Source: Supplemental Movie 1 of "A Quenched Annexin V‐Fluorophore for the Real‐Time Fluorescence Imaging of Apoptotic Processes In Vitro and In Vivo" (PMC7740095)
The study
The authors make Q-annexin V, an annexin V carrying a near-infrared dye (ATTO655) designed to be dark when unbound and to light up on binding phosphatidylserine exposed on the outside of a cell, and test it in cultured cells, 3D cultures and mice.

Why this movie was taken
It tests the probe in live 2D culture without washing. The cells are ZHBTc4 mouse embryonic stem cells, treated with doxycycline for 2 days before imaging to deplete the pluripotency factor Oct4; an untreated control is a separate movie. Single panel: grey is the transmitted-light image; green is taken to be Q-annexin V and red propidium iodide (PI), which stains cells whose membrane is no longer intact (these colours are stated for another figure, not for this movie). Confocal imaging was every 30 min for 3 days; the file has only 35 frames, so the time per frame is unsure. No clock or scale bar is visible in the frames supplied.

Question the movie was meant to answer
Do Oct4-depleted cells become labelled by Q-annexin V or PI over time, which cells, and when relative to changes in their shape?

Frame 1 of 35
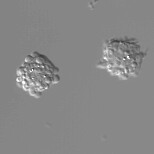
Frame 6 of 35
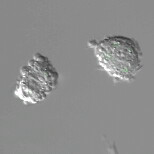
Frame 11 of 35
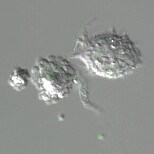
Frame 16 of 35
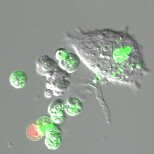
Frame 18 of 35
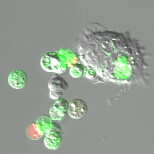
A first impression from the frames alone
The surviving colony repeatedly alternates between a smooth dome and a ragged spread sheet, possibly like expanding and collapsing trophoblast vesicles. Seen: the colony is smooth and rounded near frames 4, 12-13, 20, 25-26 and again 35, and ragged or spread near frames 8-11, 14-16 and 21-23. At frame 20 the outline is very smooth and much of the interior looks clear around labelled lumps. Established: Oct4 loss in these cells drives trophoblast-like fate, and trophectoderm pumps fluid; blastocysts can collapse and re-expand. Inference: besides actomyosin contraction alone, the domes could be partly fluid-filled, with cycles of sealing, inflation and leakage. Corpses floating in or lining a cavity would also explain why the labelled mass scatters and repacks so quickly. Regularity is unproven with about five episodes and an uncertain frame interval.

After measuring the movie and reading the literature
Dying stem-cell colony bunches up, then spreads
One small mouse stem-cell colony that had lost Oct4 irregularly rounded up and spread again; its rounded states tended to cover less area, which leans toward contraction rather than filling with fluid, but its height was never imaged, so the cause is untested.

In the doxycycline movie one of two small Oct4-depleted colonies persists while its neighbour breaks up into dead cells. The first reader saw the survivor alternate between a smooth dome and a ragged sheet and suggested a trophoblast vesicle that fills and leaks. The decisive tests, height, a lumen marker and drug treatments, are absent from these files, so the cause is untested.

Shape changes are real in this one colony. It is compact by eye at frames 4, 12-13, 20 and 24, and spread with pointed corners at 14-16 and 21. Area jumps from 1766 to 2608 px between frames 13 and 14, well beyond outline error, and varies about three times more per frame than in the control. A static corpse cluster stays equally sharp, so focus is an unlikely cause. Other parts fail: frames 22-23 are smooth-rimmed, frame 35 cannot be outlined, the interior at frame 20 is not measurably clearer, outline roughness does not single out frames 4 or 20, and no period is established.

Inflation predicts that smooth states are larger, as in blastocysts, where contraction reduces cross-section (PMC6334947). Of four smooth phases, two (frames 4 and 20) are smaller than both adjacent frames, by margins near outline error; a third (12-13) is far smaller than the spread frames after it but not smaller than frame 11; the fourth (24-26) grows by 39% while smooth. Frames 1-2 are small yet ragged, and the link between area and circularity is not significant (p=0.088). The balance leans toward an attached colony pulling in and re-spreading, about 65%, but area is not volume. Frames 24-26 could be swelling; blebs and heavy labelling follow at once, so dying cells are an ordinary alternative.

The single untreated colony also turns lobed or spiky at about five points as it grows, so alternating outline is not peculiar to Oct4 loss, although its area drops are small. Division is a possible contributor; there is no nuclear marker and no significant period.

The source paper shows these states in Fig. 4a without remark and describes only morphological differentiation and apoptosis. Fig. 3b shows nuclei across the core of one other treated colony. The nearest paper opened, PMC4263130, reports that this line's trophoblast-like cells lose tight epithelium without feeders; these cells were on gelatin in 2i/LIF, which makes a sealed vesicle less likely (inference).

What remains is a description of one colony, ordinary in kind and of low interest.

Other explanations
1. Fluid-filled trophoblast vesicle inflating and collapsing (about 12%). For: 1 of 4 smooth phases (f24-26) enlarges with a smooth rim; Oct4 loss leads toward trophoblast (PMC8282470). Against: 2 of 4 phases are the reverse, whereas a contracting fluid-filled blastocyst loses cross-section (PMC6334947); no demarcated cavity seen; Fig. 3b shows DAPI across the core of one other dox colony at 3 days (one low-resolution slice); ZHBTc4-derived trophoblast-like cells lose tight epithelial form without feeders (PMC4263130), and these cells were on gelatin in 2i/LIF. Not excluded.
2. Mitotic rounding or partly synchronous division (about 12%). For: control lobed frames are about 5 frames apart (roughly 10 h, inferred). Against: not significant; no nuclear marker; the dox colony scarcely grows.
3. Apoptotic contraction and blebbing plus attached corpses as sole cause (about 8%; likely dominant after frame 26). For: blebs at f27-30 and rising label. Against: shape changes at f4 and f12-14 precede bright label.
4. Focus change or repeated frames (about 3%): against, the static corpse cluster is unchanged and no frames repeat; weaker before f14.

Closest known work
Nearest by system, PMC4263130 (opened, passages): Oct4 repression in this same ZHBTc4 line gives flat, incomplete trophoblast-like cells that lose tight epithelium without feeders; no time-lapse shape cycling in the passages read. Nearest by proposed behaviour, PMC6334947 (opened, passages): human blastocysts expand and contract, measured by cross-sectional area; a true fluid-filled embryo, larger when inflated. PMC8282470 (opened, passages): Oct4 loss gives trophoblast-like morphology after days; no cycling or lumen in the passages read. PMC3162003 (opened, passages): Na/K-ATPase and tight junctions in mouse blastocysts; mechanism only. PMC8664257 (title and abstract only): Hydra inflation-deflation; analogy. Left as new: only the description that one Oct4-depleted colony irregularly rounds and re-spreads before dying. Ten title/abstract searches found no paper on that, which is weak evidence of absence.

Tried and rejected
Automatic segmentation after frame 9 merged colony, neighbour and corpses, so hand polygons were used for 10-26, drawn unblinded by one reader; nothing measured after 26. Periodicity: no convincing period. Circularity/solidity failed to pick out the by-eye smooth frames 4 and 20. Core texture as a lumen detector could not be validated (no known lumen available). Small patches were too variable. Focus drift and duplicate frames tested and rejected.

